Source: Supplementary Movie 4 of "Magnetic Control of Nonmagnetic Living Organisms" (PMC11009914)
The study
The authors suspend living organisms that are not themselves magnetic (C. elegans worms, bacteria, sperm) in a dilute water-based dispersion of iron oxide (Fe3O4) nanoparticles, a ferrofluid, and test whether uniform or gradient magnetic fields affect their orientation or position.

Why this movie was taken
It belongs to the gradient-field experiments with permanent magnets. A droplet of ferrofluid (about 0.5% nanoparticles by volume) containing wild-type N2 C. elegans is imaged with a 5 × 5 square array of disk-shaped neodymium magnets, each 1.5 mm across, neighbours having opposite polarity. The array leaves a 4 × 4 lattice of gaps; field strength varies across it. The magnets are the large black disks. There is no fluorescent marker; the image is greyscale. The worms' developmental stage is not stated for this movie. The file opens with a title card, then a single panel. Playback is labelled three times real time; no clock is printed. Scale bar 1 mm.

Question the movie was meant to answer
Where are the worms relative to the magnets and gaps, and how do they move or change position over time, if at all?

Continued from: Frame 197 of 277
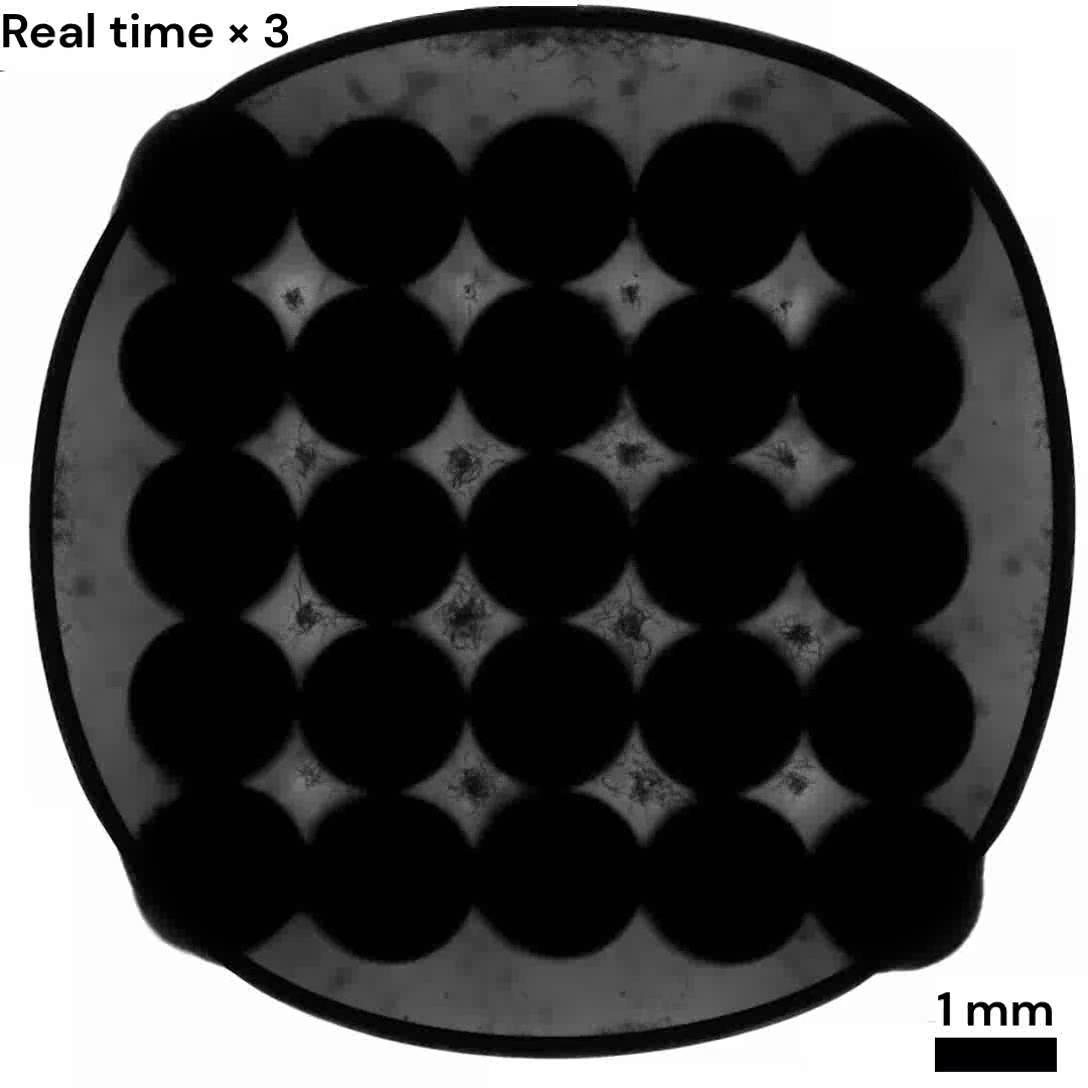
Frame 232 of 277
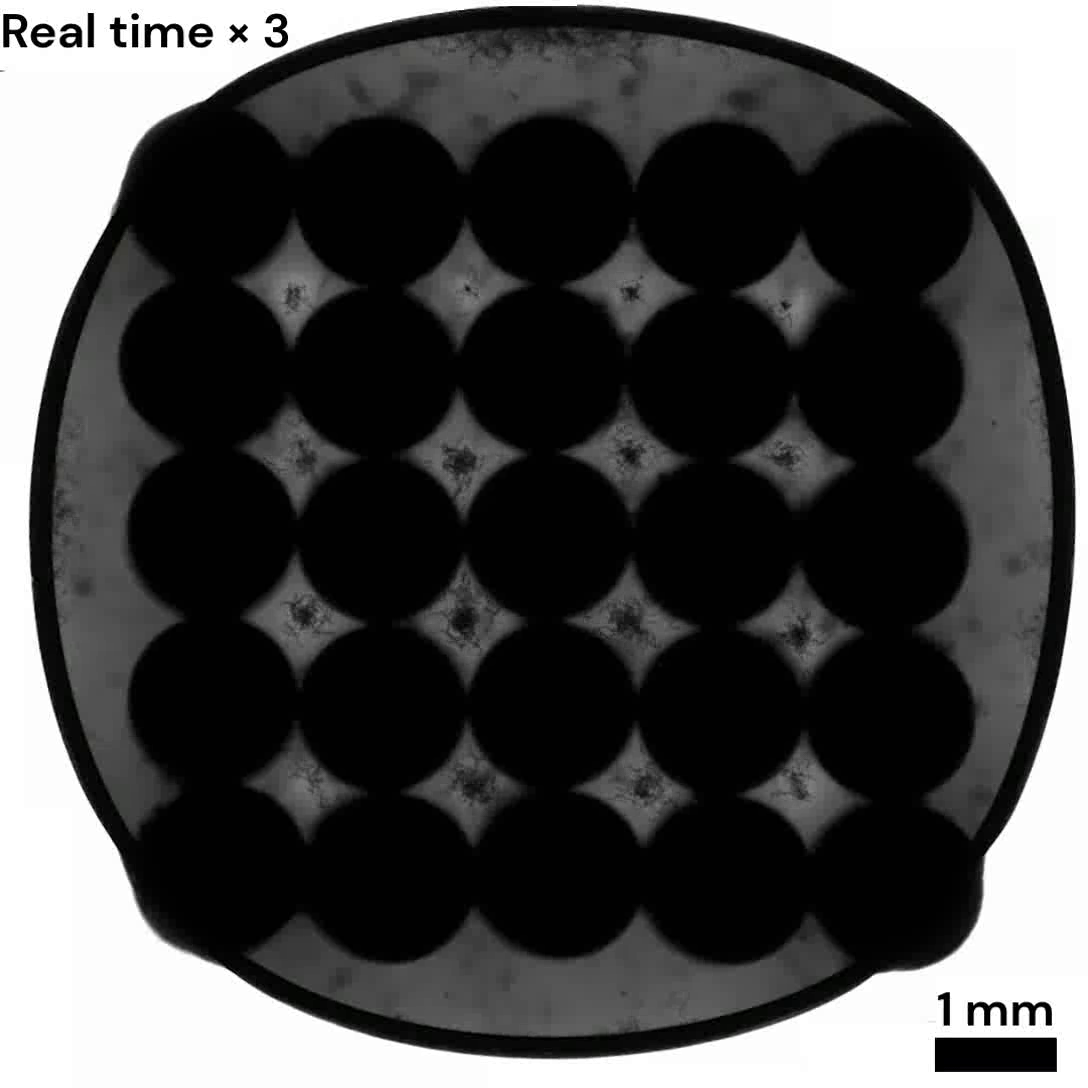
The worms are still active and still held, and their excursions look individual rather than collective. In a gap on one side of the lattice, bodies reach from the core toward a corner between magnets, stay extended for roughly the first ten frames, then loop over and are no longer extended as the group becomes compact. Later, a body in an interior gap reaches toward its own corner, while a cluster in the outer row opposite the sparse one goes from loosely spread to tighter. Thin-body activity in neighbouring gaps is no more alike than in distant gaps. This lack of synchrony argues against drifting fluid or a shaken droplet, which should move neighbouring clusters together, and favours separate animals driven by their own muscles.

In the sparse outer row, a curved body beside a small speck becomes much less exposed for much of the interval, then shows again by frame 232, while the speck keeps its place. If it is the same animal, it had probably curled or tilted rather than left. With so few bodies there, entanglement is a weaker explanation for staying central, though sticking remains possible.

No worm visibly changes gap, and activity shows no decline, though thrashing rate cannot be measured here. The persistent cores may still include inactive animals or debris.

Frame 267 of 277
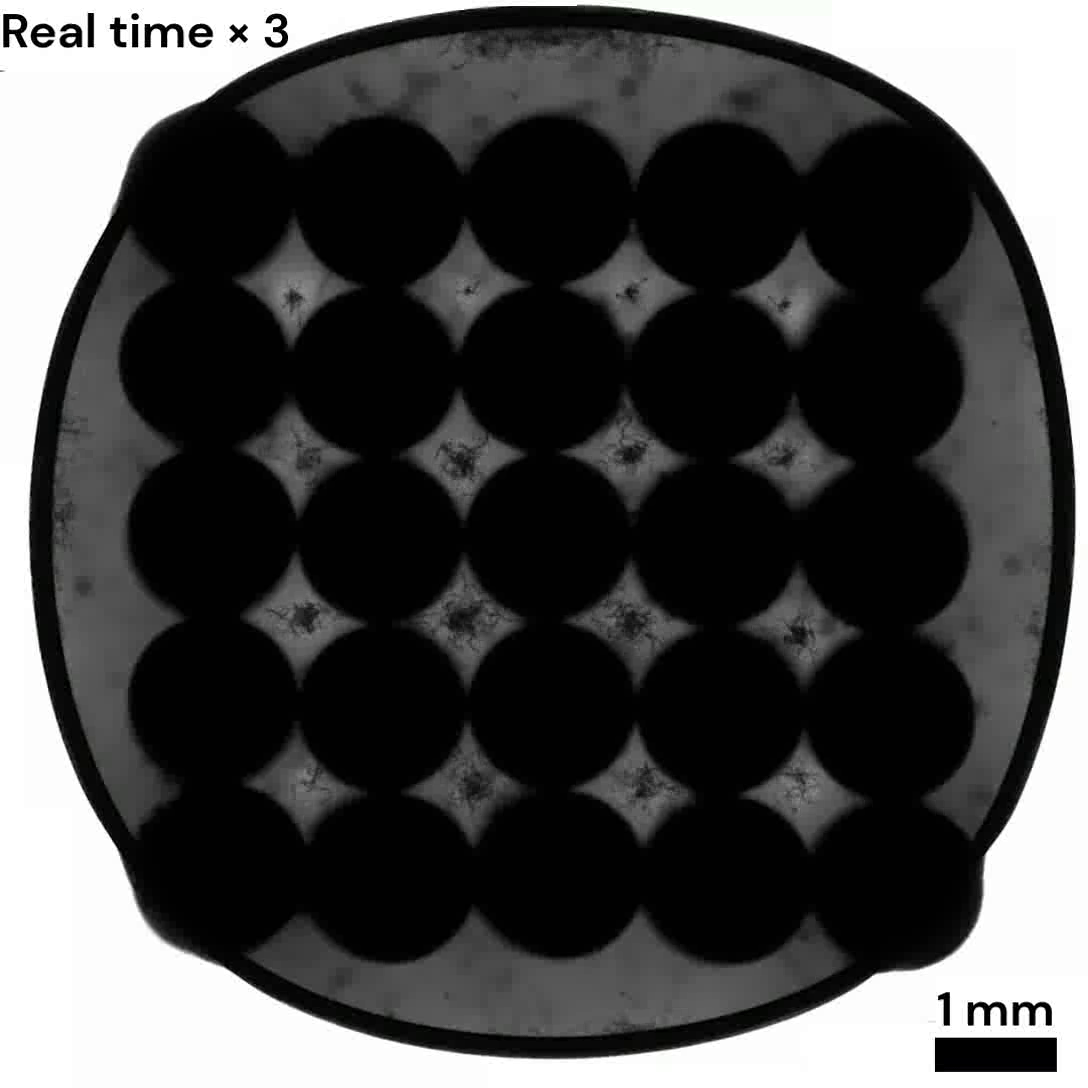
The worms keep swimming within their gaps without dispersing, so retention holds up to nearly the end of the recording. Beside one large interior cluster, bodies reach out to opposite sides of their core, draw in, then extend again with a different arrangement. In the sparse outer row, the curved body beside its speck stays extended for roughly the first third of the interval, then is mostly close to the speck again by frame 267, another excursion that ends where it began. The largest cluster also changes outline while its core stays near the middle, as expected if restless swimmers surround entangled or inactive bodies.

Worms at the droplet rim rearrange too, some projecting inward, yet most remain along the edge and few appear in the fluid between it and the array. A push away from the magnets would produce this, but edge-following, capillary trapping or evaporation-driven flow could as well. The study's companion Supplementary Movie 3 favours the push: worms there are spread through the droplet before an array is brought in, and the clusters left in its gaps loosen after it is lifted away. This movie on its own supports confinement without paralysis.

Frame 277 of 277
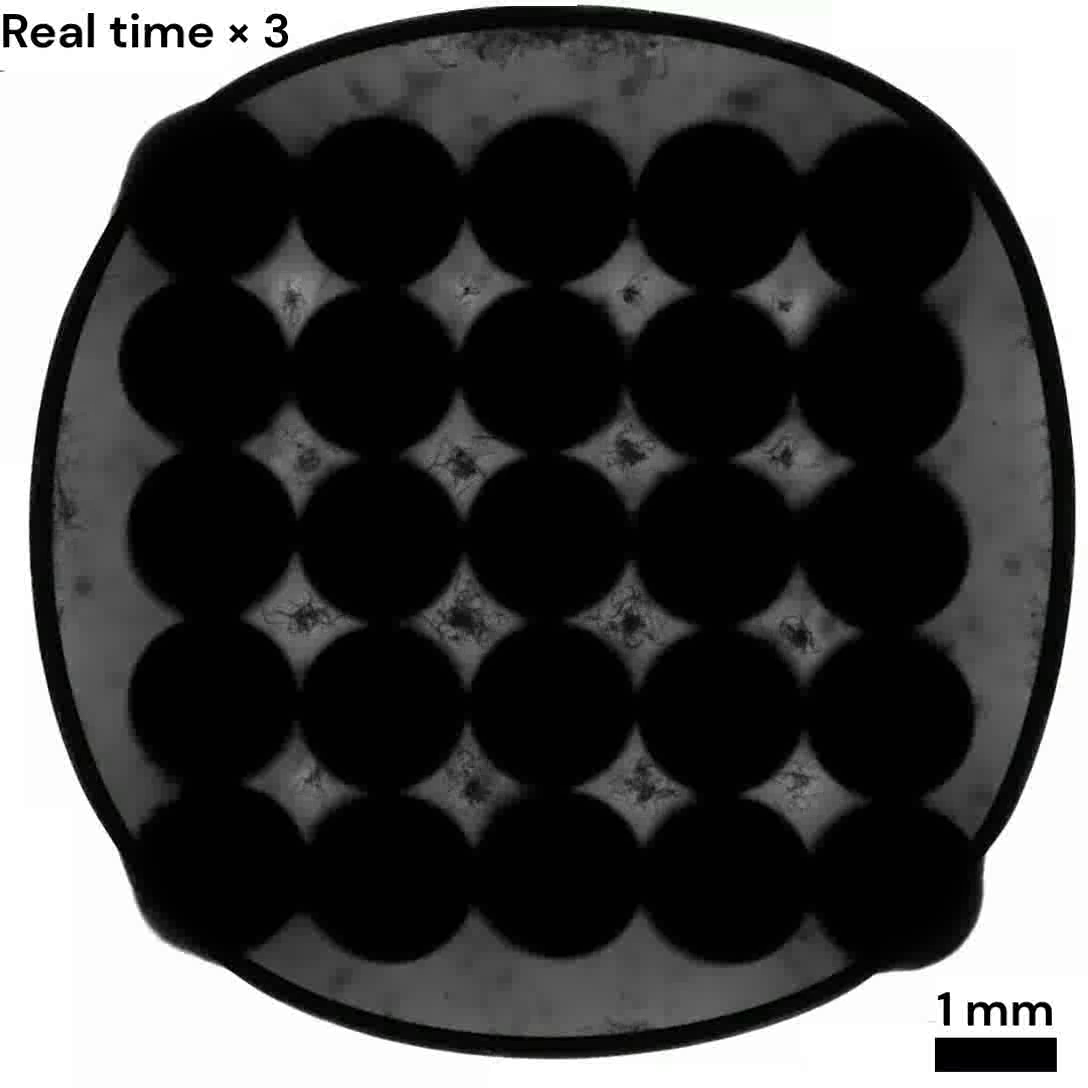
The worms are still swimming and still held as the recording ends, with each gap's cluster keeping its place while the bodies around it keep rearranging. In one interior gap, a body reaching toward a corner between magnets is no longer extended partway through the interval, and the group stays compact. In the gap beside it, bodies arc out, curl in, and finish stretched toward the disk edges. One of these looks largely separate from the core, so tangling probably does not tether every worm. The brief loss of thin bodies midway is compression, not stillness.

These excursions suggest that muscle can carry a worm some way into stronger field without taking it out of the gap. Whether the return is a passive magnetic push or the worm's own bending cannot be separated here. No transfer between gaps is visible, and rim worms remain mostly at the edge. The movie shows retention of active animals, but not their arrival or the field's necessity.

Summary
C. elegans displaces ferrofluid that is far more magnetic than its own tissue, so it should be pushed passively toward weak field, expected near the centre of each gap. The title card lasts until the recording opens at frame 127. By then all 16 gaps hold worms or dark material, 15 with a compact group near the middle and one corner gap with only a single curved body; several gaps in one outer row are also sparse. Through frame 277, thread-like bodies extend toward disk edges, curl and re-form, mostly around persistent cores, while each cluster's centre shifts by less than about 0.05 mm. Neighbouring clusters change out of step, which favours separate animals driven by body-wall muscle over shaking or shared flow, and activity does not decline. Worms at the droplet rim also rearrange but mostly stay there. The population therefore looks near a steady state: swimming changes posture much more than location. Exposed bodies of roughly 0.3–0.5 mm suggest larvae, if they are not partly hidden. No clock is printed, so times are frame numbers; the 151 recorded frames probably span under 20 seconds of real time at usual frame rates, so longer retention is untested.

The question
The movie answers this clearly for visible position, and partly for movement and cause. Worms cluster near the centres of the gaps, with others along the droplet rim (frame 127), and the clusters hold those places through frames 162, 197, 232, 267 and 277 while bodies keep bending. No transfer between gaps is visible, but opaque magnets could hide worms or crossings, and individuals cannot be followed. Central clustering within gaps fits a push toward weak field. This movie records neither arrival nor a field-free control, so alone it leaves tangling, sticking and behaviour open. The companion Supplementary Movie 3 helps: worms start spread through the droplet, gather in gaps and away from the array once it is brought in, and the clusters loosen after it is lifted, so field or magnet presence probably makes and holds them, and most are not permanently stuck. "Static" describes the clusters, not the animals.

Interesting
1. Most clusters have a persistent dark core with a moving fringe (frames 127–277), and the cores mostly sit slightly toward the array's middle, by up to about 0.18 mm in corner gaps. The core may be entangled worms, inactive animals, eggs or debris; the inward shift may reflect the field at the array's edge or the viewing angle. The pattern is clear, its makeup and cause uncertain. Higher magnification, a viability dye, paralysed or dead worms, and a field map would help.

2. Bodies reach toward gap corners and compact again (between frames 127 and 232, and again by 277). Thrashing may carry worms partway against the push, with return by the field, active turning or tangling. I am moderately sure of the excursions, unsure of the return. Tracking single worms, one per gap, while comparing swimmers with paralysed animals and stages would separate these.

3. Worms line the droplet rim, with few visible between it and the array (frames 127–277). Field repulsion, edge-following, capillary trapping or evaporation flow could hold them. Supplementary Movie 3 shows worms spread through the droplet before magnets arrive, which favours repulsion. I am confident of the pattern, less so of its cause. Non-magnetic dummy disks, a sealed chamber and passive beads would distinguish these.

